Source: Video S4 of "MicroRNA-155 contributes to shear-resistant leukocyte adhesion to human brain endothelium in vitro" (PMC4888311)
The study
The authors raise or lower the microRNA miR-155 in a monolayer of the human brain endothelial cell line hCMEC/D3, with or without the inflammatory cytokines TNFα and IFNγ, and test how leukocyte cell lines interact with it under flow.

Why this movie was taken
It is the control for the miR-155 overexpression experiment with monocytes. The endothelium was transfected with a scrambled pre-miR and not given cytokines. Human monocytic THP-1 cells labelled with the dye CMFDA (green) are drawn through a flow channel over it at 0.5 dyn/cm² for 5 min; flow is then raised to 1.5 dyn/cm² for 30 s. The frames shown are the green fluorescence channel only; the endothelium carries no green label. 10x objective; field of view 640 × 480 µm; 40 images per min; stated recording time 5.5 min; no clock is printed. The small green arrowheads are drawn on the movie, and the caption does not explain them.

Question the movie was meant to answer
How do THP-1 cells behave on control, unstimulated endothelium under low flow, and when flow is raised?

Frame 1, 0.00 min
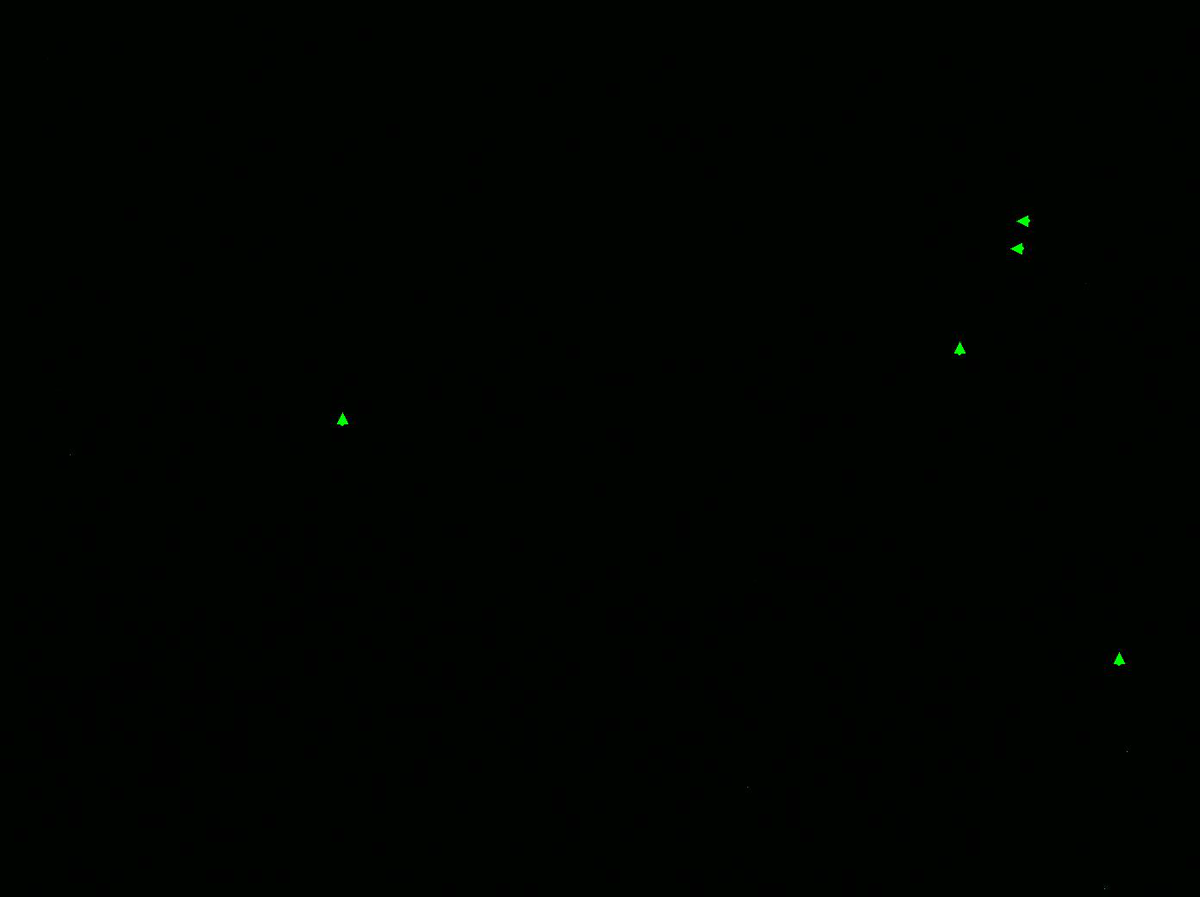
The system is the first step of monocyte entry into the brain: capture of a flowing leukocyte by the vessel wall. The wall is a monolayer of hCMEC/D3 brain endothelium, unlabelled and so unseen here; the leukocytes are THP-1 monocytes, whose trapped CMFDA shows where they are but not whether they are activated. In other work, monocytes tether through selectins and α4β1 integrin, then arrest when α4β1 and LFA-1 bind endothelial VCAM-1 and ICAM-1. Resting human brain endothelial models carry very little VCAM-1 and variable ICAM-1 (PMC10204262), and unstimulated hCMEC/D3 appears to have enough ICAM-1 to hold activated neutrophils (PMC4409718). Cytokines raise these ligands on hCMEC/D3 (PMC3623852) while also inducing miR-155. With a scrambled pre-miR and no cytokine, this monolayer should give the basal level of capture, with the effect of transfection included. Flow at 0.5 dyn/cm² gives slow cells time to form bonds; the step to 1.5 dyn/cm² is meant to test whether those bonds hold.

At the start, the endothelium has no detectable monocytes on it. Even after strong brightening, nothing of THP-1 size (roughly 10–15 µm) and brightness appears, including next to the five drawn arrowheads, which perhaps mark sites of later interest. The few faint specks are too small to be whole cells and may be debris or noise. The assay therefore begins from an essentially empty surface.

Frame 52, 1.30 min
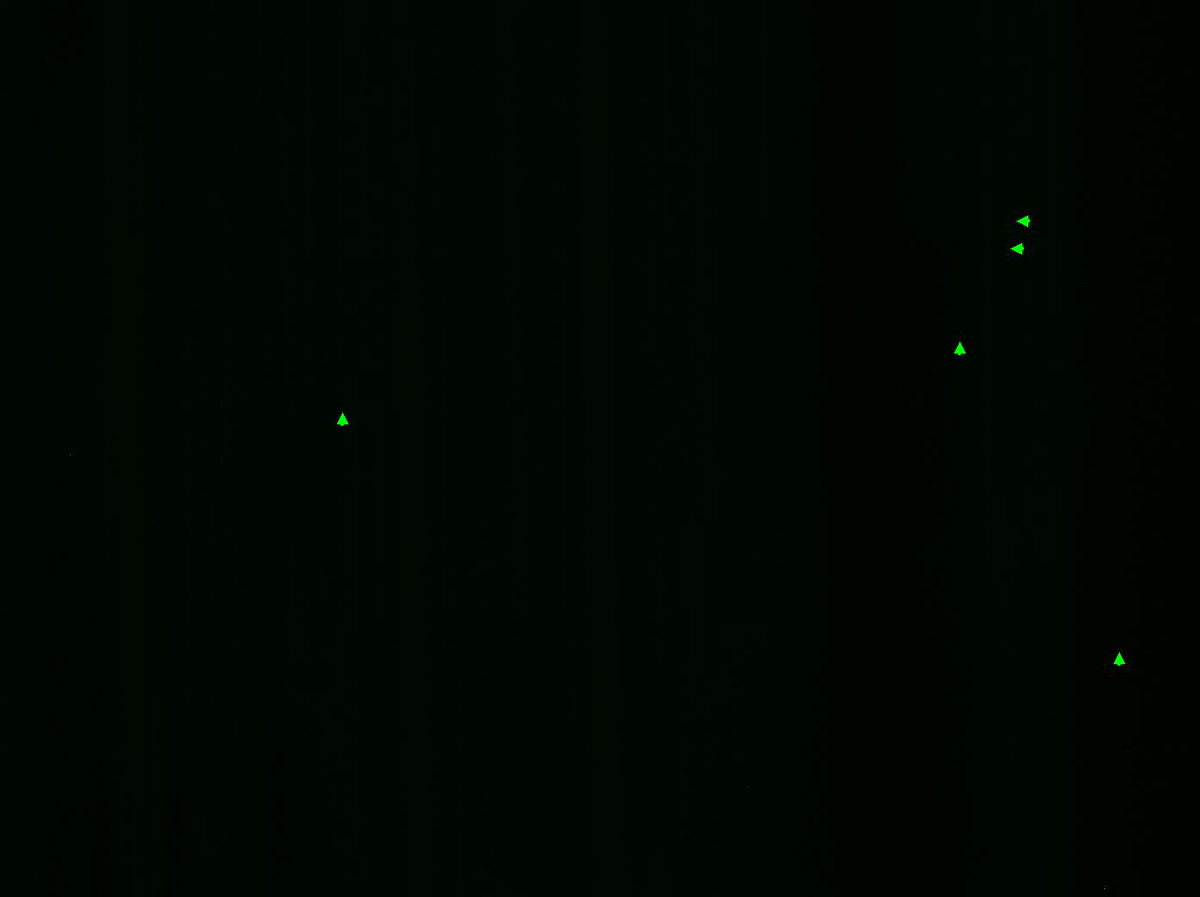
The main THP-1 suspension has probably just reached this stretch of endothelium, and its cells are passing over without being captured. Two stray monocytes came first, at 0.56–0.61 min. Both tracks are sharp, so they probably drifted near the wall. Each entered beyond the paired arrowheads' end of the field and left at the opposite end one image later, which sets the flow direction. They covered over 300 µm between exposures, at least about 200 µm/s, and neither paused. The channel then stayed dark until about 1.23 min. Faint parallel streaks appeared first on the lone arrowhead's side and had spread across most of the field by 1.30 min, many spanning its full 480 µm.

Labelled cells carried in laminar flow would smear like this within one exposure. The streaks are dim and often wider than a cell, which suggests cells in the faster fluid above the focal plane, too far from the wall to form bonds. Free dye is less likely to make such narrow lanes, but one frame does not exclude it. No round, stationary monocyte is visible on the endothelium, including beside the arrowheads, so supply has begun but arrest has not.

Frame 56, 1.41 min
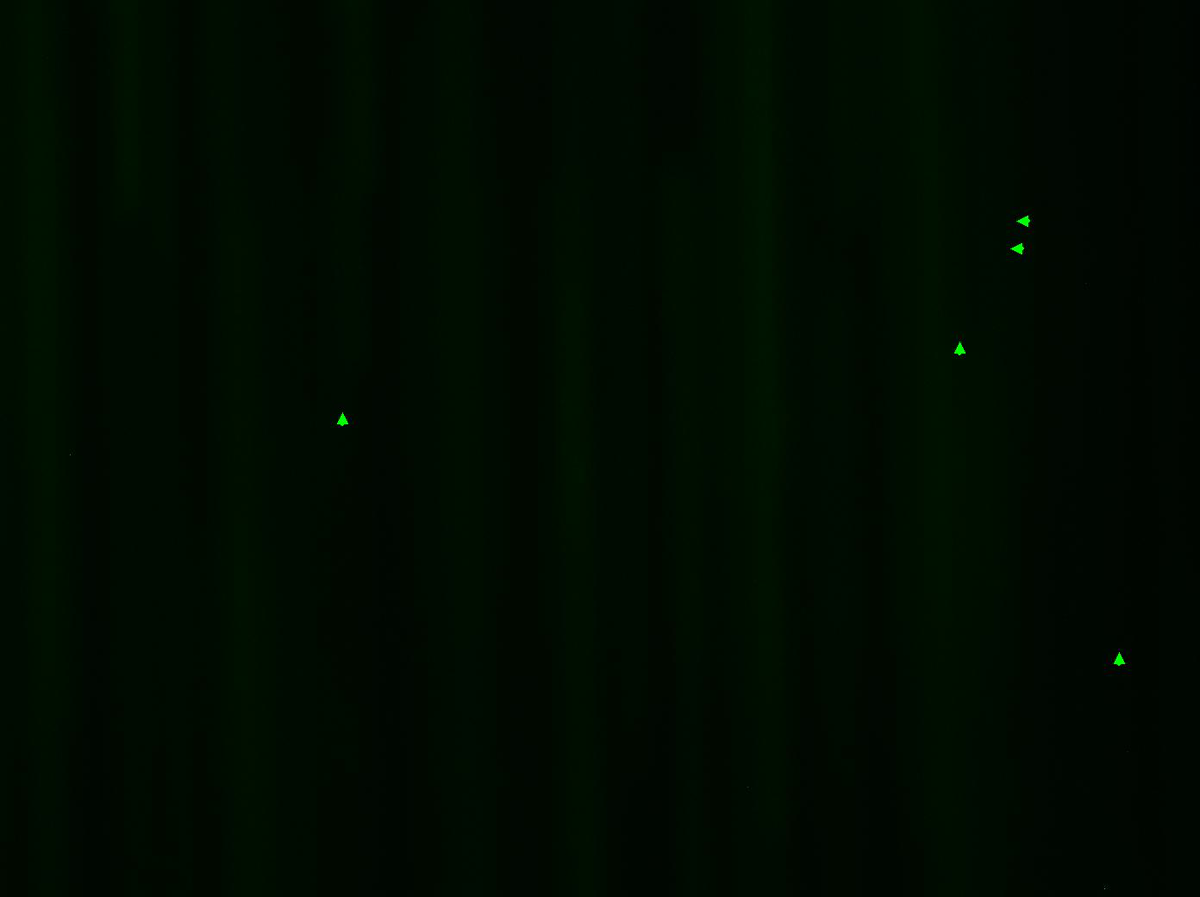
The monocyte supply to this stretch of endothelium is rising, but THP-1 cells still pass without binding. Over these six or seven seconds the streaks grow from a few faint lanes to a dozen or so brighter ones. The brightest lanes change from one image to the next, about 1.5 s apart, and several streaks now begin or end inside the field. Discrete labelled cells crossing during an exposure would do this, so free dye is now an unlikely main source.

A streak spanning the 480 µm field within a 1.5 s interval means at least about 320 µm/s, far faster than the few µm/s typical of selectin-mediated rolling in other systems. Many streaks are broader than a cell, so these monocytes probably travel above the focal plane, out of reach of endothelial ligands. None shortens into a round, stationary cell, including beside the arrowheads. With arrivals only just building, this cannot yet be read as low adhesiveness.

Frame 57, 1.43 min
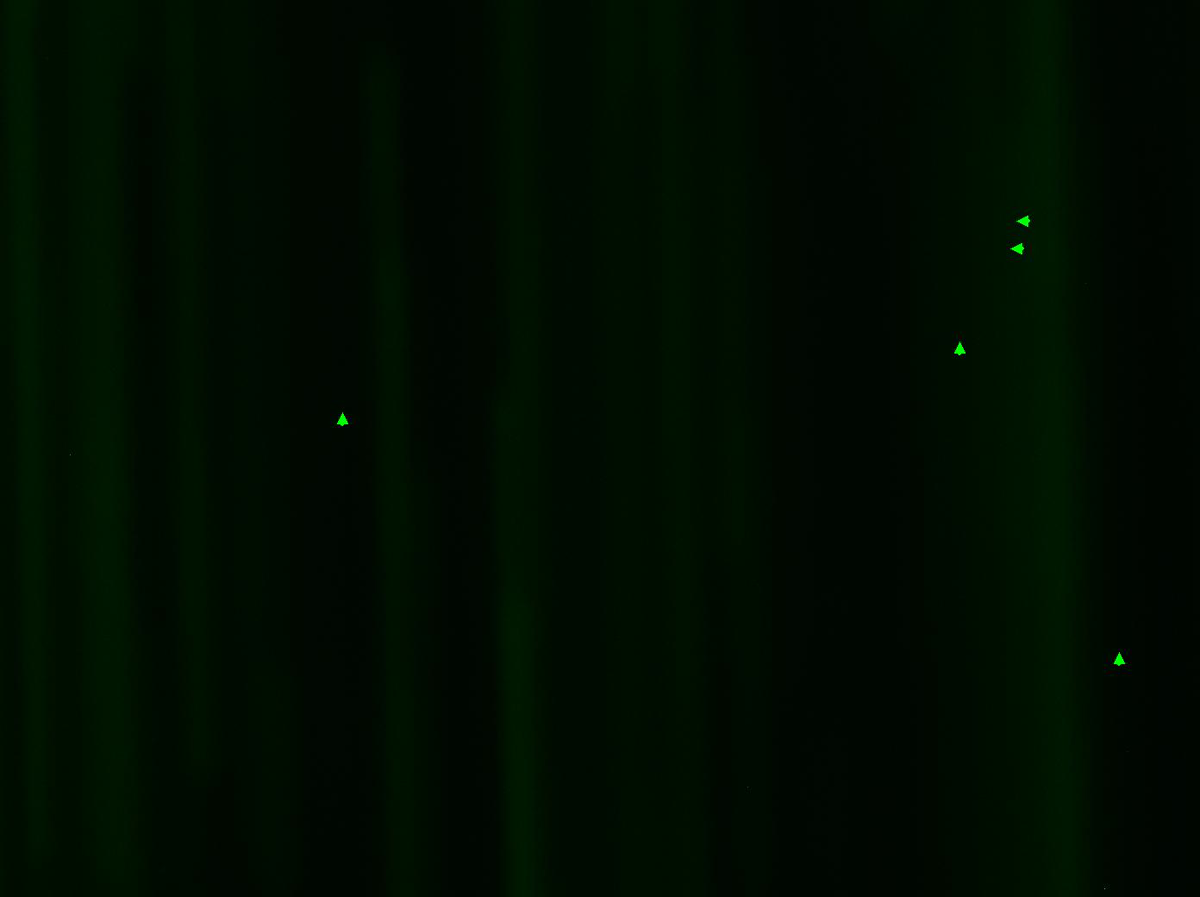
The monocyte stream is still passing over the endothelium without being captured. Within one 1.5 s interval almost the whole set of streaks is replaced: the strong lane right of mid-field has gone, and a new one now runs the full 480 µm past the paired arrowheads. No cell leaves a compact spot behind, so these THP-1 cells are being carried through, with no sign of the tethering or slow rolling that would keep a monocyte in view from one image to the next.

The new lane is about 50 µm across, several cell diameters, which suggests one or more cells blurred well above the focal plane, probably too high to touch endothelial selectins or integrin ligands. Its passage beside the arrowheads is therefore not evidence of binding there. The turnover shows a continuing supply, but cells seen passing at this height say little about how adhesive the unstimulated monolayer is.

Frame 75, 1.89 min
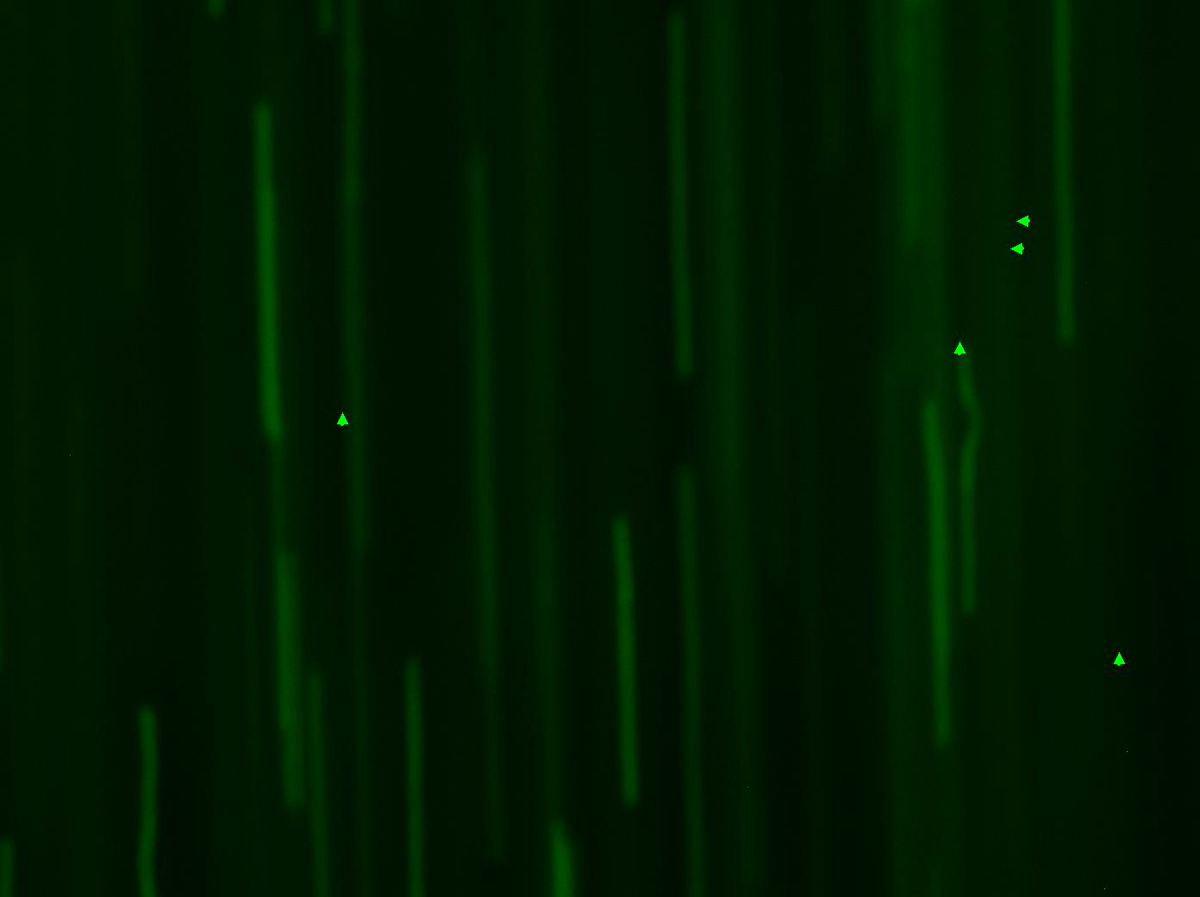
THP-1 monocytes are now travelling close enough to the endothelium to touch it, so basal capture can begin to be tested. Until about 1.66 min most passing cells were dim, broad smears. From 1.74 min, and strongly by 1.89 min, many tracks are bright, about one cell wide and only about 140–190 µm long, meaning slower cells nearer the focal plane. In laminar flow the fast central stream arrives first and the slow near-wall layer later, and settling probably adds to it; a drop in flow or a refocus is less likely.

A track records only the exposure, not the whole 1.5 s interval, so its length understates speed: the sharp early cells at 0.56–0.61 min covered over 300 µm between exposures. These monocytes therefore probably drift at 200 µm/s or more. That fits a cell-sized body carried beside the wall at 0.5 dyn/cm² and is far too fast for selectin rolling. One monocyte's track kinks sideways about 35 µm downstream of the central arrowhead of the right-hand group, perhaps from brushing the endothelial surface or being pushed aside by a neighbouring cell. No compact, stationary monocyte is visible, so contact appears possible but arrest has not yet followed.

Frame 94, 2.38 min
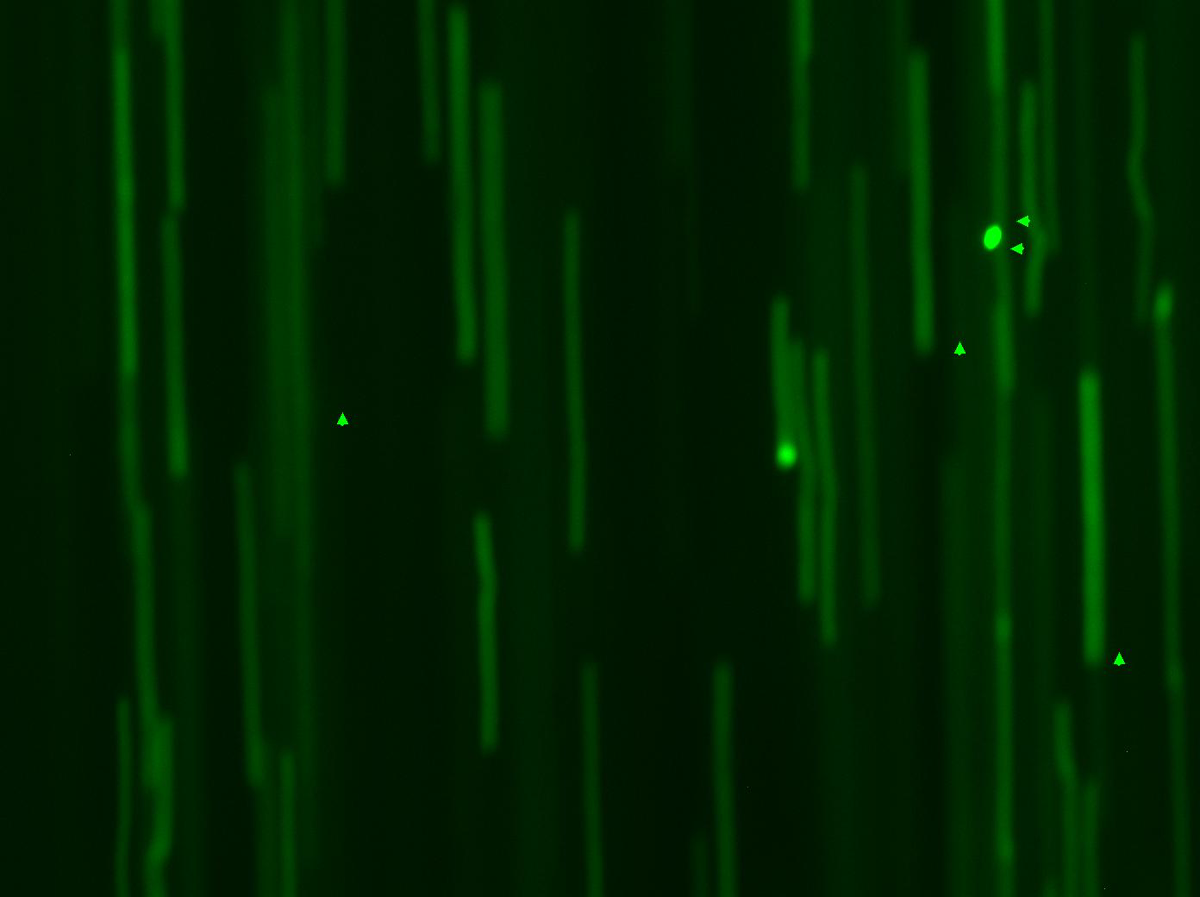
The unstimulated endothelium has captured its first visible monocyte, so basal adhesiveness is low but not zero. Between 2.23 and 2.30 min a THP-1 cell stops beside the paired arrowheads. By 2.38 min it has shifted by no more than about 1–2 µm while neighbours stream past, so it is arrested or nearly so. It is an oval of about 10 × 14 µm, bright because its dye no longer smears. Probably a few bonds, such as α4β1 or LFA-1 with basal VCAM-1 or ICAM-1, hold it, though the dye cannot identify them.

Other contacts look weaker. At 2.30 min a monocyte lower in that region left a bright spot within its track, suggesting a sub-second tether, and was gone by 2.38 min. Another now shows a spot at one end of a shortened track, so it has just stopped or just been released.

The sideways kink recurred at the same place at 2.15 min, favouring a fixed bump on the monolayer over my earlier idea of a pushing neighbour.

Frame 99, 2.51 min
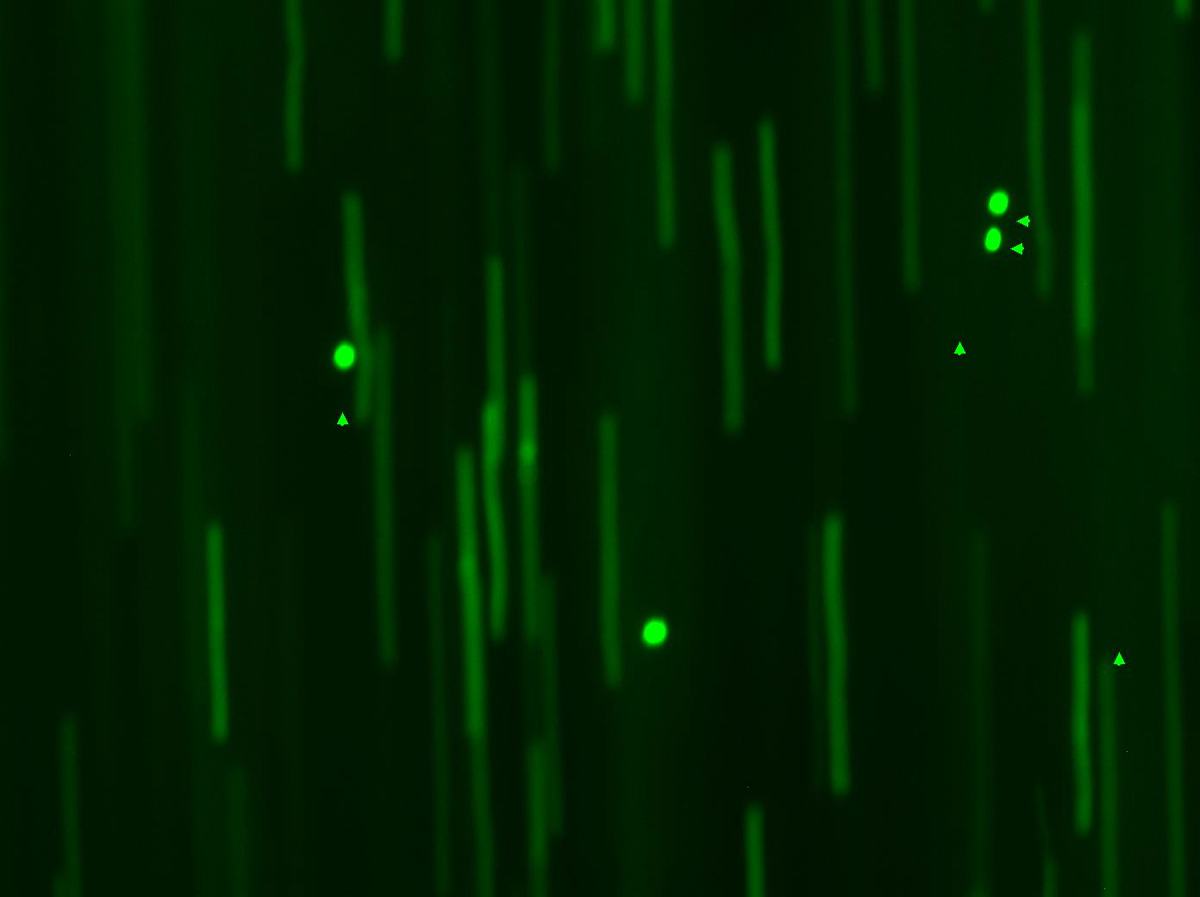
The resting endothelium is now slowing monocytes in several ways, from brief tethers to rolling and firm holding. One THP-1 cell stopped abruptly mid-field and then crept about 20 µm downstream in each 1.5 s interval, roughly 14 µm/s. That is at least several-fold slower than its freely drifting neighbours, so bonds are probably forming at its front and breaking at its rear. A second cell, approaching the lone arrowhead, slowed the same way, advancing about 20 µm since the last image.

Beside the paired arrowheads the first captured monocyte has moved only about 1 µm, and another has now stopped about 20 µm upstream of it. One image cannot show whether this newcomer will stay; a locally adhesive patch or its neighbour may have slowed it.

The direction of creep shows that the spot ending a track at 2.38 min was a cell just stopping. It was gone 1.5 s later, a failed tether. Most monocytes still pass.

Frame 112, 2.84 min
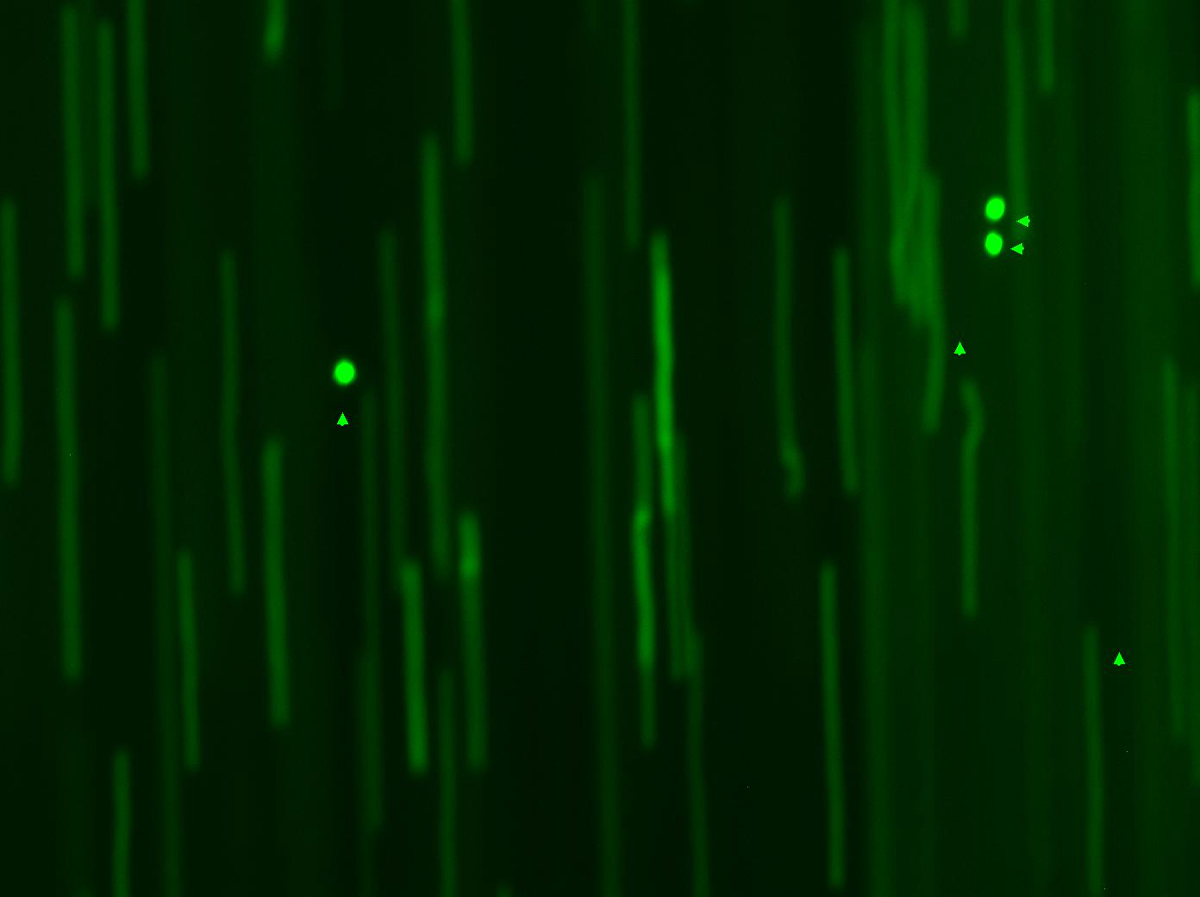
Two contacts that began alike have now come apart: one monocyte has gone from rolling to firm arrest, while another rolled on without being held. The THP-1 cell near the lone arrowhead, earlier covering about 20 µm per image interval, slowed to roughly 1 µm/s, stopped by about 2.65 min, and has stayed there since. Probably enough longer-lived bonds, such as α4β1 or LFA-1 with basal ligands, formed to balance the drag, although the dye shows neither integrin activation nor which bond is used. The mid-field cell kept moving at about 17–19 µm/s, with no lasting slowdown, and was gone by 2.66 min, most simply by rolling out of view.

The newcomer beside the paired arrowheads has proved a stable capture, settling about 3 µm and then holding, as has its neighbour. Near 2.61 min a third monocyte paused against it but was soon gone, so an arrested cell can briefly catch another without retaining it.

Three cells are now held while dozens pass, so basal arrest remains rare.

